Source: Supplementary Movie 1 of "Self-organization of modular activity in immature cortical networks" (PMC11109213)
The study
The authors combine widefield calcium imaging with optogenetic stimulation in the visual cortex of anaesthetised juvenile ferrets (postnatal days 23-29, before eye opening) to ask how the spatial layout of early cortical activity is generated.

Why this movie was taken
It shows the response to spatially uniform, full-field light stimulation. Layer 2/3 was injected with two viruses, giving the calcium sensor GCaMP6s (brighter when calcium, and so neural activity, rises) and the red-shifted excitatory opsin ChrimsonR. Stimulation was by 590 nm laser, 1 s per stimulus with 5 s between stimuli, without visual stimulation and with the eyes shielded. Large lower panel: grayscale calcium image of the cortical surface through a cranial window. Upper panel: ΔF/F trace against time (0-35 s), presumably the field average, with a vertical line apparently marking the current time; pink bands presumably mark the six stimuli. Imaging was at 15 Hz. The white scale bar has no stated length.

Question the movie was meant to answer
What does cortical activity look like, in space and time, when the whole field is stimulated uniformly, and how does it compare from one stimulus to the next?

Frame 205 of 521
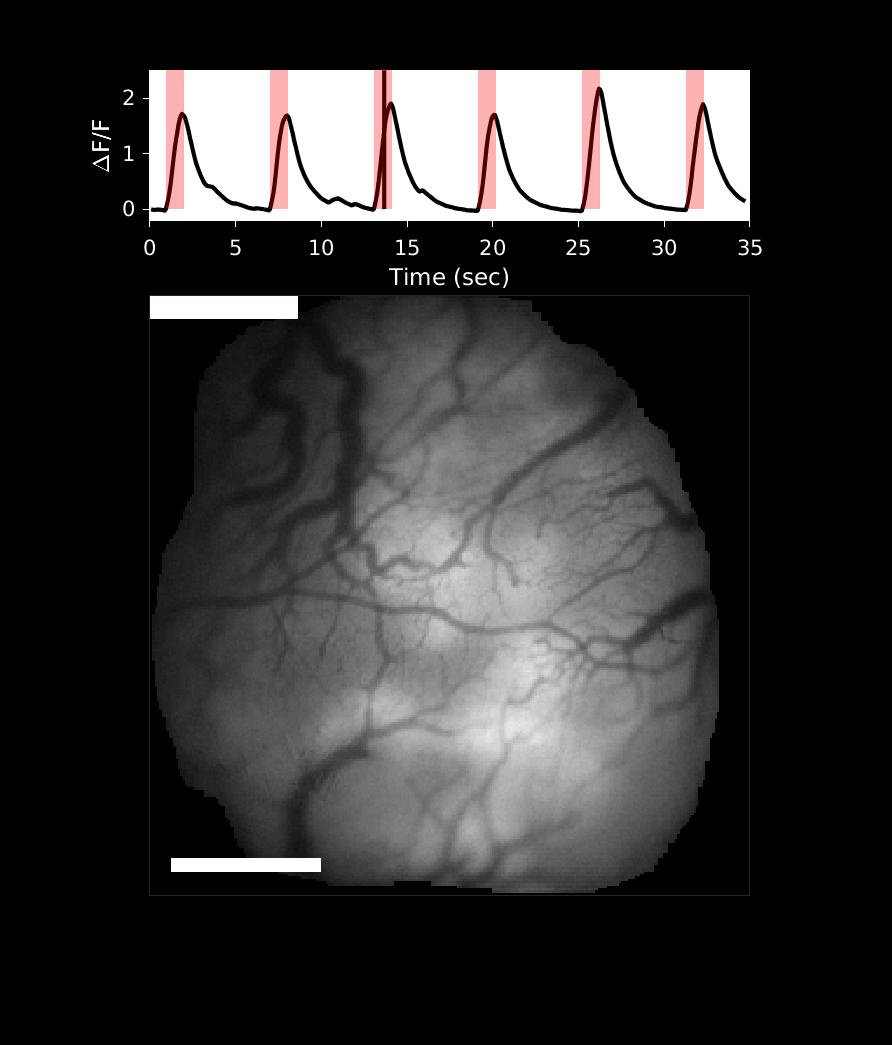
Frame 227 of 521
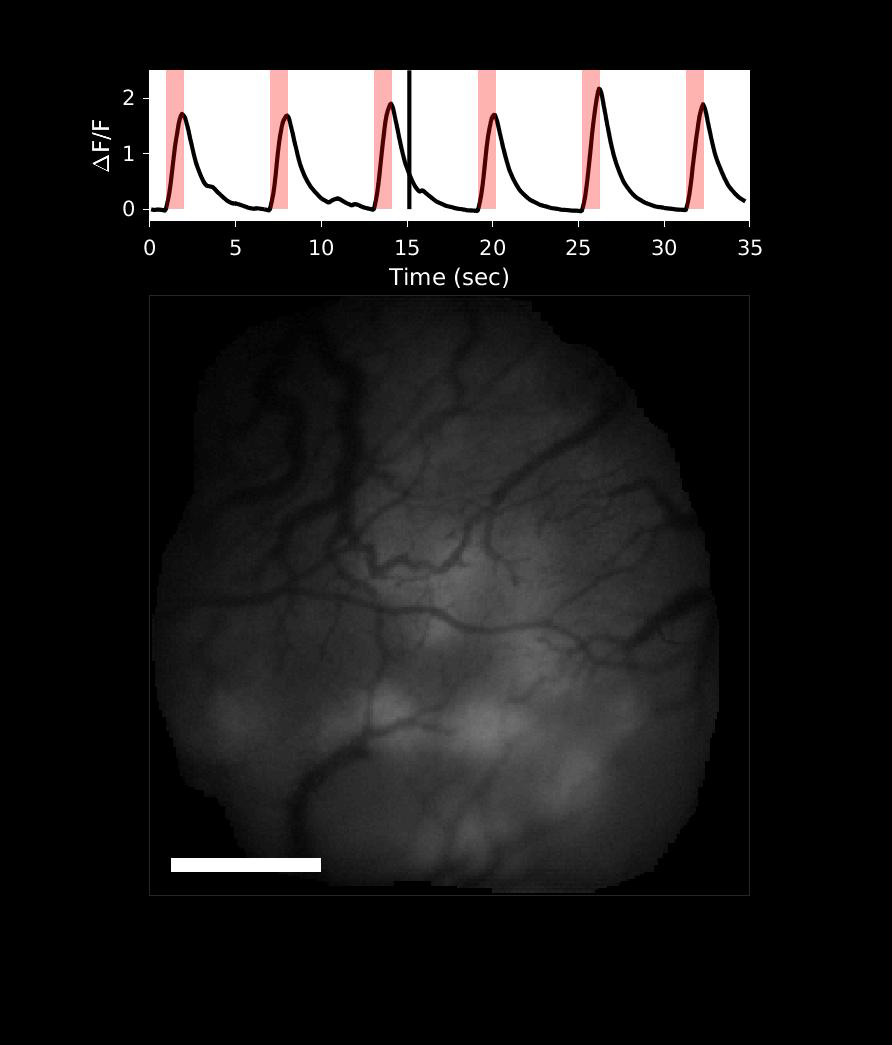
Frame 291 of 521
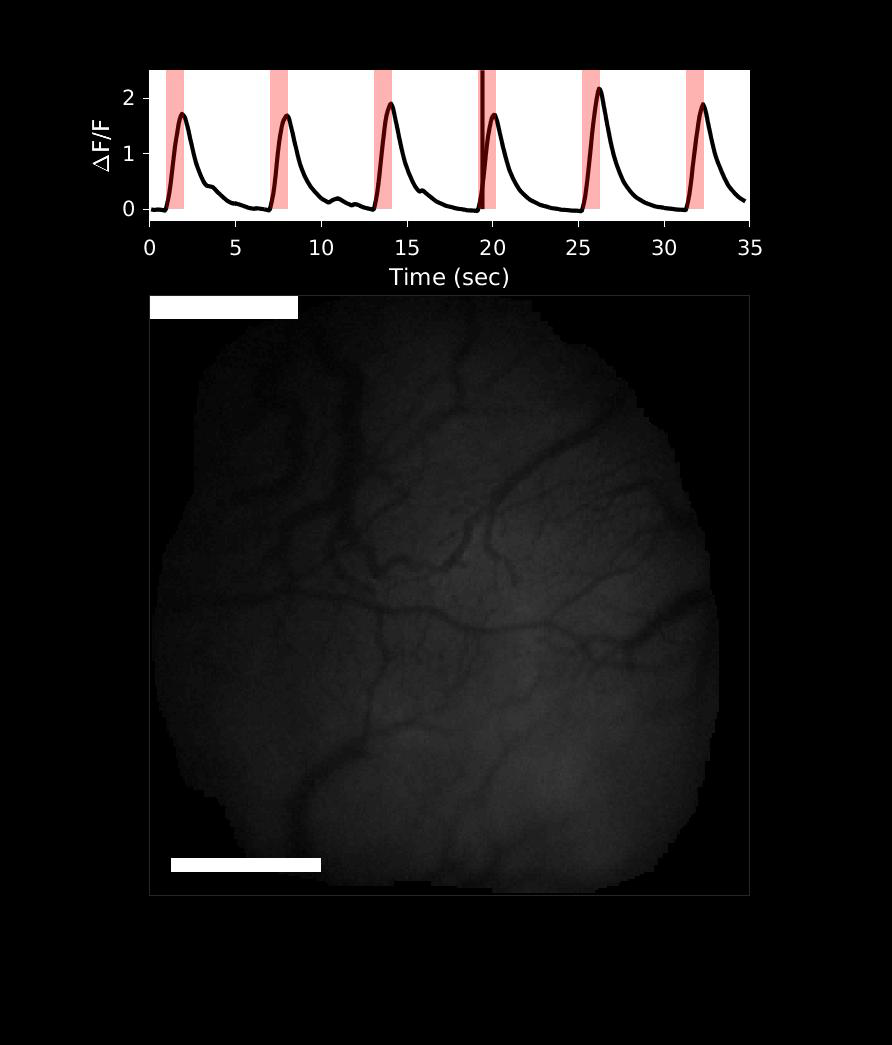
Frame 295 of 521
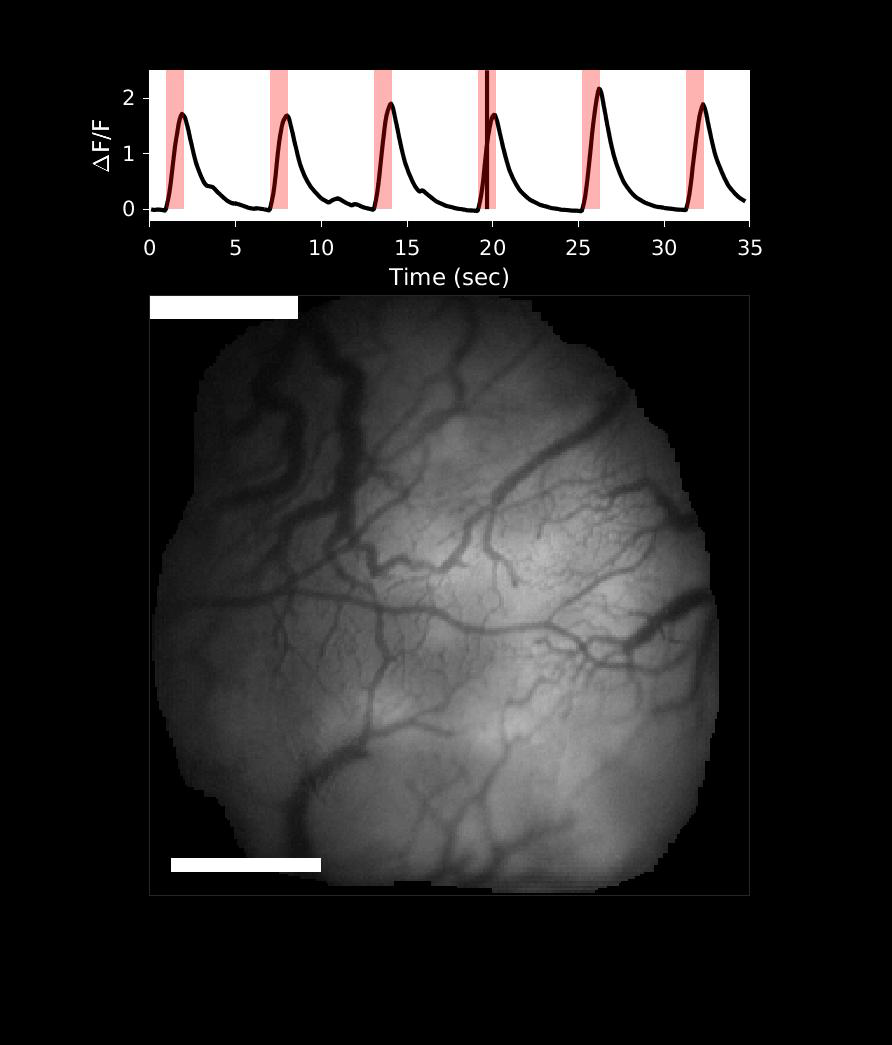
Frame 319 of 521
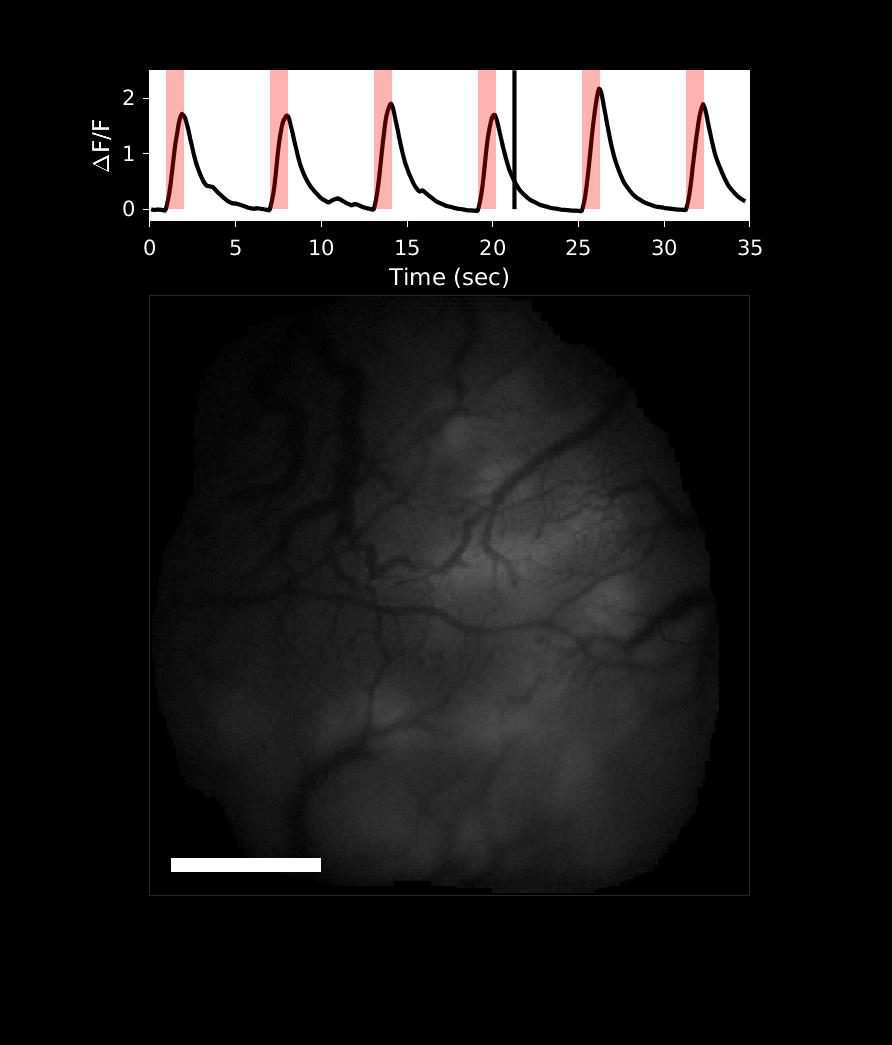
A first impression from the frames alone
Uniform drive gives a diffuse rise that turns into discrete modules within a few tenths of a second. Seen: at frame 291 the calcium rise is broad and soft-edged. By frames 295-298 separate domains stand out, and in the sixth response nearly smooth cortex at frame 476 is clearly patterned by frame 479, 0.2 s later. The notes measured about a quarter gain in relative contrast over 0.27 s in pulse four, with the layout nearly unchanged. Inference: opsin drive first depolarises neurons broadly, then local excitation with broader suppression amplifies small biases into modules. A fixed expression map with linear readout would have constant relative contrast. A sensor or spike-threshold nonlinearity could also increase contrast.

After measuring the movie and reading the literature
Uniform light response sharpens into patches during onset
When a young ferret's visual cortex is lit evenly, calcium first rises in a soft pattern that is similar from pulse to pulse, then within a few tenths of a second turns into patches whose layout differs between pulses.

The first reader saw the cortex brighten smoothly and then break into patches. In maps divided by mean brightness this is visible, most clearly in pulses 4 and 6, which are nearly flat three frames into the light and patchy within another four to six. Raw relative contrast rises in 6 of 6 pulses.

Much of that number is not pattern growth. Blood vessels, whose contrast should be a fixed fraction of brightness, also gain 15-30% early in every pulse, as if about 5 grey levels of diffuse signal were added during the light. After dividing by the vessel gain, contrast grows by more than 15% in 4 of 6 pulses and not at all in pulses 1 and 3, both of which began with leftover spontaneous domains.

I first reported that the pulse-specific pattern trails the mean by about 0.1 s. A further test removed that claim: the lag appears in 5 of 6 pulses with a late template, but with a mid-rise template or none it scatters around zero.

What holds up is a change of layout. Early in the light the six responses resemble one another more than they do later, in 11 of 15 pairs; the three exceptions all involve pulse 1. In pulse 4 the specific layout at frame 291 correlates only 0.25 with its later form and 0.87 by frame 296. So the reader's 'layout nearly unchanged' is true only of the whole image, which fixed structure dominates. Synthetic movies with a fixed pattern and compression do not reproduce the change. At equal brightness the late layout is weaker on the way up in 6 of 6 pulses; without a template the gap is small and holds in 5 of 6.

Intracortical interaction is the best explanation, at about 70%. The support is the authors': with excitatory synapses blocked, in three other animals, light gives a smaller, flat rise. Low light also gives weak modularity, so part of that flatness may be low drive. Suppression between patches, the circuit form and the true neural delay are untested here. A spontaneous event starting during the light cannot be excluded.

In print this is the paper's central claim. Fig. 2d shows a softer frame at 0.40 s than at 0.93 s, and the authors tell reviewers that calcium rises across the field and a modular pattern emerges, citing this movie. Patterns were scored only at stimulus offset. The divergence during the rise is a small addition from six pulses in one animal. The fast sensor used for spontaneous events in PMC12160389 could test it.

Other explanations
1. Fixed expression map, linear readout: about 3% as whole cause. Predicts constant contrast and one layout; layouts differ between pulses. It may well supply the early common layout.
2. One common sensor or spike-threshold nonlinearity on a fixed input: about 8%. It cannot rearrange a layout, but it could explain part of the modest growth in total contrast, since the template-free rise/fall gap is small.
3. Compression or rounding: under 3%. Fixed-pattern movies with real time courses of pulses 4 and 6 and H.264 return 0.83-1.04 where real specific values are 0.1-0.6 (original encoder unknown).
4. Additive diffuse light while the laser is on (leak or out-of-focus direct drive): present, about 5 grey levels. It explains much of the raw contrast gain and most of the shared part's rise, but not the rearrangement. Source unresolved; Fig. S1 shows notch and band-pass filters before the camera.
5. Leftover or ongoing spontaneous activity: about 15% as main source of the pulse-specific part. Domains are visible at frames 16, 107 and 198 (pulses 1-3). Pulses 4 and 6 start nearly flat and still pattern, but an event starting after light onset cannot be excluded.
6. Thalamic or retinal input: about 3%; LGN silencing and luminance controls argue against.

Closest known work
PMC11109213 (source, opened): nearest. Same movie, same claim that modules emerge from uniform light, plus synaptic block. Left as new: only the frame-by-frame description, a common early layout diverging into pulse-specific ones (11 of 15 pulse pairs, one animal), and the vessel-contrast caveat.
PMC12160389 (opened, passages): spontaneous events before eye opening at 50 Hz with a fast sensor; active modules shift over a few hundred milliseconds. Same tissue and timescale; not evoked by uniform light.
PMC12923880 (opened, passages): model of adult V1 giving modular responses to full-field optogenetic light; I saw no onset growth measurement in tissue in those passages.
PMC8654369, PMC10945769 (abstracts only): modular spontaneous activity in developing ferret cortex.

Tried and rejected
The ~0.1 s lag, in my first version, was withdrawn: it vanishes or changes sign with a mid-rise template or none. Removing 0, 5 or 8 grey levels and excluding ever-clipped pixels does not change that verdict: with unclipped pixels the template-free lags are -129, 20, -24, 9, 3, 23 ms. Raw contrast alone is insufficient because vessels gain contrast too. Fixed pattern with compression is rejected. Fixed pattern plus a 5-grey offset is rejected for the specific part. Pulse 5 shows 33% growth after vessel correction, but its template-free residual is flat (0.94 at 45 grey levels, 1.15 at 90, 1.07 falling at 90), so it is mixed evidence. My autocorrelation modularity was unreliable, returning zero in frames with obvious domains (pulse 1, peak of pulse 6), and it did not show a rise in pulse 4 until frame 309; no claim rests on it. The dark hole at frame 380 was ignored.

